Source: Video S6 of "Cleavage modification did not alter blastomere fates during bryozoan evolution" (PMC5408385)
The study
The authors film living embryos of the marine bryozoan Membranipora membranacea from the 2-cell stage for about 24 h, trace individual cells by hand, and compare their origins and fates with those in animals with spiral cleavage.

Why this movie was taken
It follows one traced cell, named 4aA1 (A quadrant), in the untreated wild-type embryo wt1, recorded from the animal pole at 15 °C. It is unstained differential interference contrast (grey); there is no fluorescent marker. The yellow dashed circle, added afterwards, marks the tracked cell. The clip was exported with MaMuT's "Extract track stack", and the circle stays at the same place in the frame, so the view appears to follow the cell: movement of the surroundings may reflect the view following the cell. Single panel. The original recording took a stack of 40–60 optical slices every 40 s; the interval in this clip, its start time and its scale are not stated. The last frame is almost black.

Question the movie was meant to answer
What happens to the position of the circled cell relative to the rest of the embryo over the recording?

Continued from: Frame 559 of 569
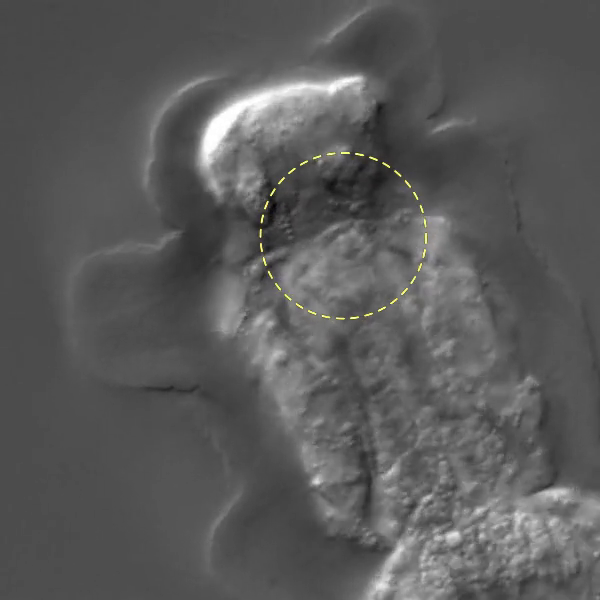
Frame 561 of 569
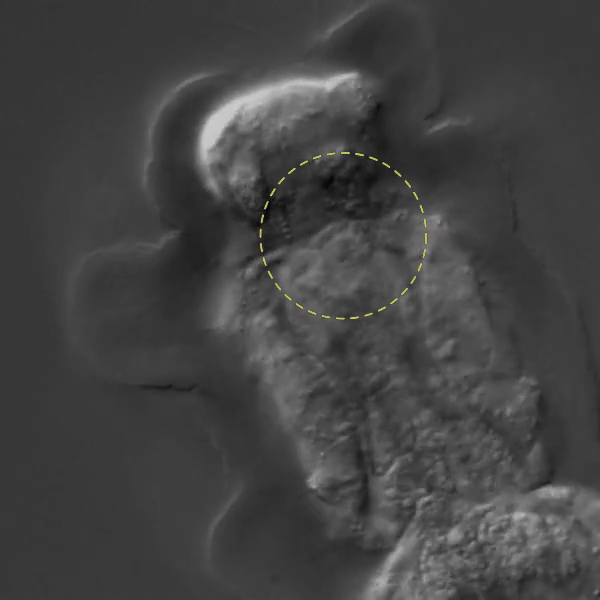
The embryo hardly changes over these two frames, and 4aA1 keeps its place inside it, just on the inner-mass side of the domed border. That border holds its shape, so it is a real boundary at this depth rather than a momentary flicker, but so short a hold cannot show whether it is a lasting separation from the slab. The slab shifts slightly outward along with the envelope, so this is not further elongation. The overall dimming belongs to the clip, not to the cells.

Toward the sheet, the part of the central cleft nearer 4aA1 becomes less distinct while its far end persists. The sheet's granules now sit behind a clearer smooth margin, probably granule-poor cytoplasm or a cell edge. Both changes are too quick for much cell rearrangement and fit a slightly different optical plane, which also weakens the sheet's coarse face as a sign of remodelling. 4aA1's outline is still unresolved, and no division is visible.

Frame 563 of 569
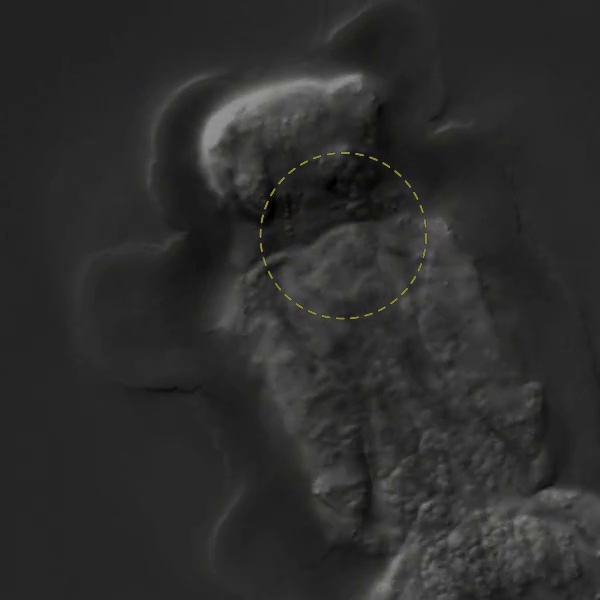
The embryo holds its arrangement, with 4aA1 still internal and just on the inner-mass side of the domed border. That border gets cleaner: the granular crest of the inner mass becomes a smooth, continuous arc running across the circle, and a rounded profile sits beneath it. A smooth cell surface facing a cleft or recess would look like this, so the boundary is better supported than a mere line of granules. But the change takes only two frames and the clip is fading, so a slightly different optical plane and lost fine texture explain it better than cells reshaping. The rounded profile could be a cell, but I cannot assign it to 4aA1.

The slab keeps its shape, and the granule clusters in the recess beneath it persist. The sheet and envelope shift sideways together by a small amount, so this is not migration of 4aA1 or further elongation. No division is visible.

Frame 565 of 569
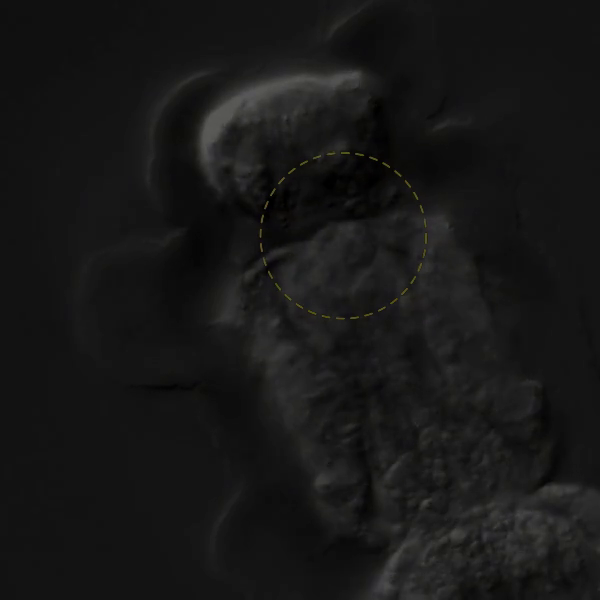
The embryo keeps its arrangement over these two frames, with 4aA1 still marked inside it, just on the inner-mass side of the domed border. That border now stays in place through several consecutive frames, including its smooth ridge toward the flank, which supports a real cell or tissue surface at this depth. It still does not show whether the slab has separated for good.

The rounded profile beneath the border also persists, its curved edge a little easier to follow, so it is probably a cell or a large nucleus rather than a chance group of granules. I cannot assign it to 4aA1, and no division is visible. The central cleft toward the sheet remains too.

The slab's small corner knob and granules soften, but the clip's fade removes fine texture everywhere, so this is not evidence of cells smoothing or spreading. The slight shifts of slab and sheet are too small to show further elongation or migration.

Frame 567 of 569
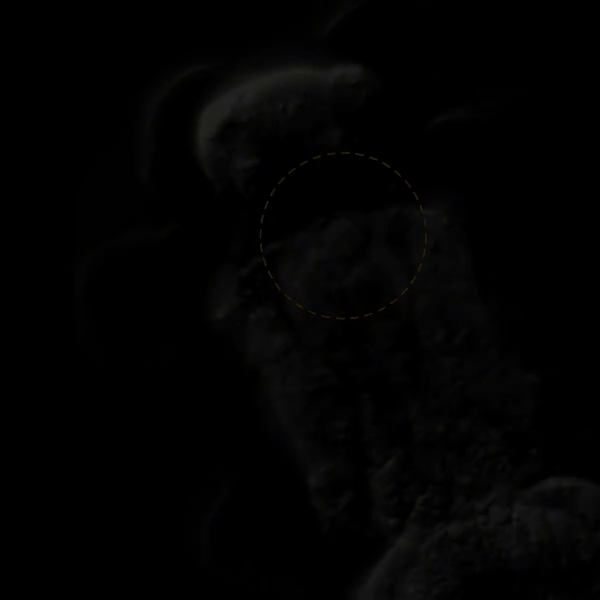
The embryo keeps its layered arrangement as far as this nearly black frame can show, with 4aA1 still marked inside it and just on the inner-mass side of the domed border. That border and the rounded profile beneath the dome stay where they were while the clip fades out. No division is visible.

Fine changes carry no biological meaning here, because only a few grey levels are left. The smooth ridge toward the flank breaks into short pieces, a second curved contour appears deeper in the circle, and the recess under the slab looks empty; all of these fit faint texture dropping out, whereas cells do not rearrange so widely within one frame. The ridge's persistence up to the previous frames remains the better evidence for a continuous surface. I see no elongation or migration of 4aA1.

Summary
A *Membranipora* embryo builds its layers from a small number of cells with traceable ancestry, so a cell's fate depends on both lineage and where tissue movements place it. At the start (frame 11), a granule-rich outer layer already encloses a smoother inner mass, with 4aA1 near their boundary, beside a sheet of B-quadrant cells. Until about frame 143 the outer layer becomes a straighter sheet beside 4aA1 and a thick slab opposite, and the cell hardly changes place. From about frame 143 to 337 it moves toward the slab and toward the embryo's long axis, with a pause near 193–247. From about 350 the embryo lengthens and narrows while its egg envelope folds and shrinks around it; 4aA1 then keeps its distance from the slab. Lengthening slows near 523–537 and resumes by 559. A domed boundary between slab and inner mass shows in the late frames. The last frames (561–567) show little change before the fade to black. I saw no division, and the authors' annotation follows 4aA1 as one cell. The clip matches their whole-embryo recording frame for frame; at that recording's stated speed-up, one frame is about 40 s, so frames 11–559 span roughly 6 h and the main relocation a little over 2 h.

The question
4aA1 moves from the inner edge of the sheet to a deep position near the opposite slab, and from one flank toward the midline. Frames 11, 159 and 329 show it best: the distance to the sheet's outer face roughly doubles, while that to the slab's outer face falls by about half. In the authors' recording of the same embryo, merged across depths, it goes from about 70 to 44 per cent of the way from slab to sheet by frame 337, while that distance grows only about a tenth. A C-quadrant inner cell approaches the slab much less over this time, and 4aA1 passes a B-quadrant inner neighbour. The cell therefore changes its place among other inner cells. After about 350, its further separation from the sheet is explained by embryo lengthening. The cell's outline was never resolved, so whether it crawls or is pushed remains open, and movement in depth was not measured.

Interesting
1. The embryo lengthens by about 40 per cent after frame 350 and narrows, as its envelope collapses. The other wild-type recordings show lengthening and envelope folding too, so I am sure of both, but not of their cause. Cells could be intercalating, the outer layer could be squeezing the inner tissue, or release from the envelope could help. Tracking labelled membranes in three dimensions, with and without myosin inhibition or the envelope, would test it.

2. Small round bodies appear at the slab's free corner (frames 143–159) and leave this optical section. The whole-embryo recording keeps a rounded knob there, which later bears fine bristles. They are probably cells or cell ends, perhaps ciliated, rather than passing blebs, but I am unsure. Membrane, DNA and tubulin labels would settle it.

3. The domed border and the recess under the slab (about frames 519–566) could mark a forming cavity, a basal surface or an invagination. I am fairly sure a boundary exists at that depth, but no widening gap was found. Full optical stacks with stains for basement membrane and apical junctions would distinguish these.

